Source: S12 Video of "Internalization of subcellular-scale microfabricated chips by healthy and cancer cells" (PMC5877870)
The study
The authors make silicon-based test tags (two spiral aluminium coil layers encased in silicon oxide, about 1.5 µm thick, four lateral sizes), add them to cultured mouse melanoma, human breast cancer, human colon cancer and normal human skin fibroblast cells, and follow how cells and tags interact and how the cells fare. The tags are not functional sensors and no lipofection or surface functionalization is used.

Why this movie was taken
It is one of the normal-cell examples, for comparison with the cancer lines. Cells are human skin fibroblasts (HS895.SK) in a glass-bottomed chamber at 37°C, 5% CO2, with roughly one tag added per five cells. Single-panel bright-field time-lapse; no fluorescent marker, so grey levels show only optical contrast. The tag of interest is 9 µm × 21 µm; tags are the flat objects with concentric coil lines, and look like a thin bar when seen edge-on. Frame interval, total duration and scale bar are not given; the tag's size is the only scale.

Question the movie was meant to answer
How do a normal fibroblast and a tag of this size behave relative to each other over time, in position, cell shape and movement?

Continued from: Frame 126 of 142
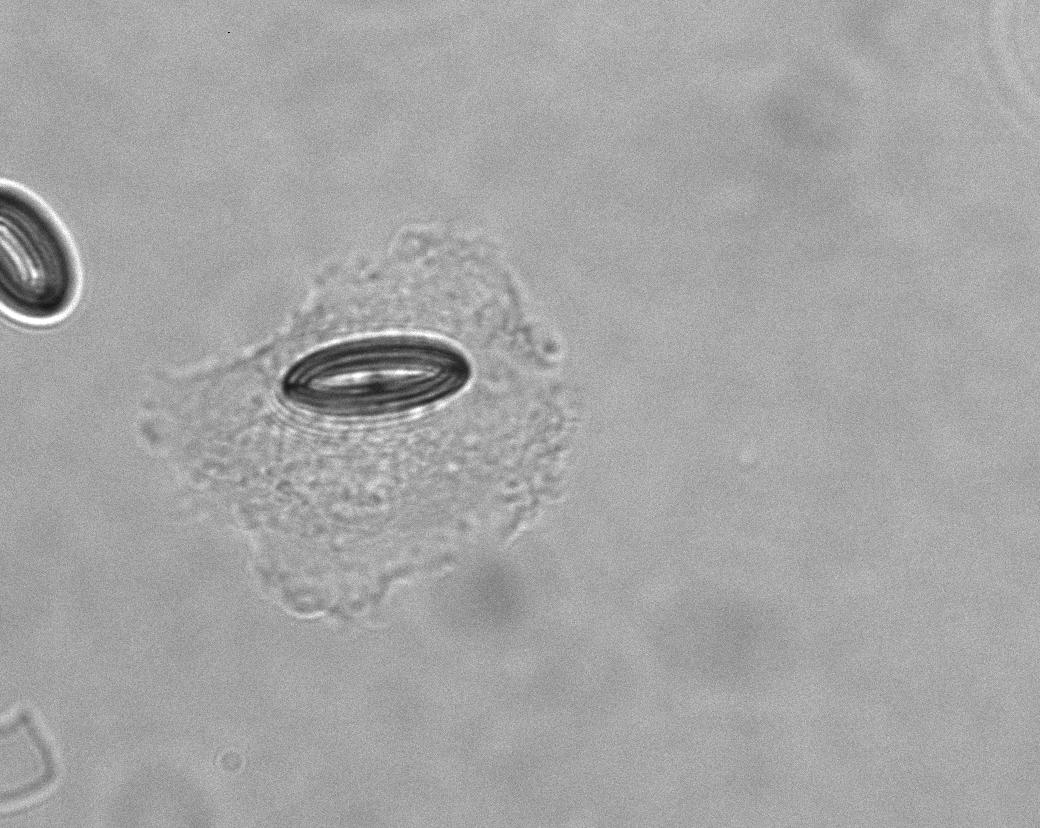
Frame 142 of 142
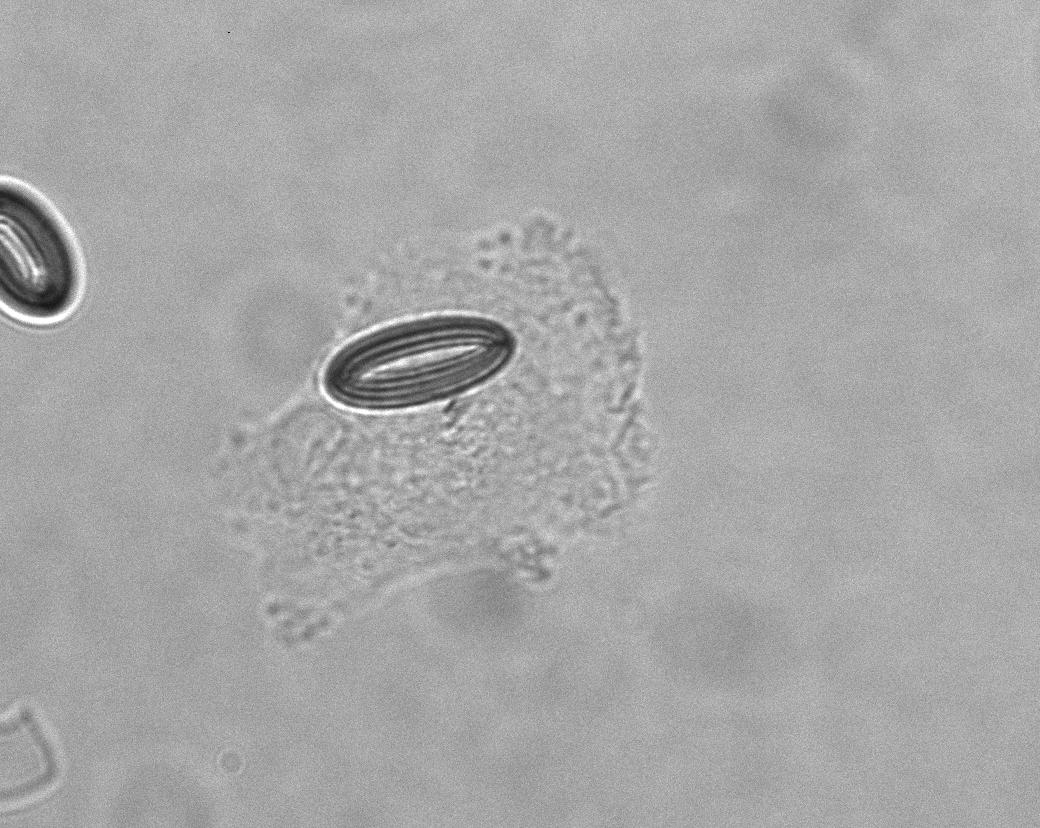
The fibroblast keeps migrating as one spread cell, with the first tag carried along at its trailing side. Its ruffled front advances steadily by about 9 µm, probably through continued actin polymerisation. The rear corner withdraws about as far, nearly all in the first half of the interval, then largely holds, as expected if adhesions release episodically under actomyosin tension. The lower margin draws into a smooth concave arc between two lobes, probably under tension between anchored points.

The tag moves only about 5 µm, mostly once the rear has released, turning slightly one way and then about 15° back. It lags the front until one end reaches the trailing margin. A dark granular cluster first overlaps the tag and later emerges beside it, so cell material, or debris on the cell, shifts relative to the plate rather than being locked to it.

The second tag stays still. This fibroblast therefore holds, spreads and crawls with a tag this size, but the movie does not establish uptake.

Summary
Fibroblasts spread and crawl by pushing actin-rich margins forward, gripping through integrins and contracting with actomyosin. These mechanisms are inferred, since nothing is labelled, and times are frame numbers.

At frame 1, two touching rounded bodies are present, the larger already engaged with an edge-on tag. Through about frame 34 the tag-bearing body rocks and blebs above a thin, probably anchored sheet, while the tag turns with it. Blebs are also known from spreading cells elsewhere (PMC6391022), so they need not mean damage. The second body slides around it and loses its separate outline. By frame 52 a ruffled margin surrounds both, but a faint seam persists near 60 and sharpens by 73. A second, shorter tag is contacted, moved and then released between about 65 and 82. Meanwhile the tag-bearing side rounds up, and by frame 82 a body about 20 µm across holds the first tag beside a spread sheet. It constricts into two lobes by 85, with a third granular body alongside by 90. By 96 one outline surrounds all three, and by 108 it has respread. From 108 to 142 it migrates steadily with the first tag, its front advancing about 17 µm.

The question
The movie answers this partly. Association is clear: the tag stays with the cell from frame 1 to 142, travelling and rotating with it through rocking, spreading (52), rounding (82) and migration (108–142), while the second tag stays nearly still late on. The tag does not prevent spreading or crawling. It strains the rounded outline at 82 and lags toward the trailing margin by 142.

Uptake is not settled. The continuous rim at 82 favours enclosure, but the crisp tag at 142 could lie on top of the thin sheet; telling surface-bound from internal chips usually needs an outside-only label or quench (PMC11339096). Two cells are likely up to about frame 90; how many make up the final sheet is uncertain. With one example and no tag-free cell followed here, the tag's effect on shape or speed cannot be measured. In companion movie S11 a tag-free fibroblast's rounded body also shifts off a thin disc beneath it, so such rocking is not specific to tags.

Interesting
1. Two or three bodies end as one outline (90–108). The 20 µm body at 82 matches the tag-bearing body at the start, so it gives no sign of an earlier merger. The later merging could be overlap, failed cytokinesis or fusion. Overlap is simplest; confidence is low. Nuclear and membrane labels, with tag-free controls, would test it.

2. One tag was kept and another released (65–82). The kept tag was longer (about 21 against 15 to 16 µm) and was met while the cell was round; the released tag met a spread margin, perhaps of the other cell. Size, timing and cell identity are therefore confounded. The different fates are clear; the cause is a guess. Adding same-sized tags before or after spreading, with confocal membrane imaging and an outside-only tag label, would test it.

3. The tag moves mainly when or after the rear releases (108–142), suggesting coupling to the contractile body rather than the front. Confidence is moderate, from two episodes. Tracking tag, nucleus and rear adhesions together, with and without myosin inhibition, would test it.

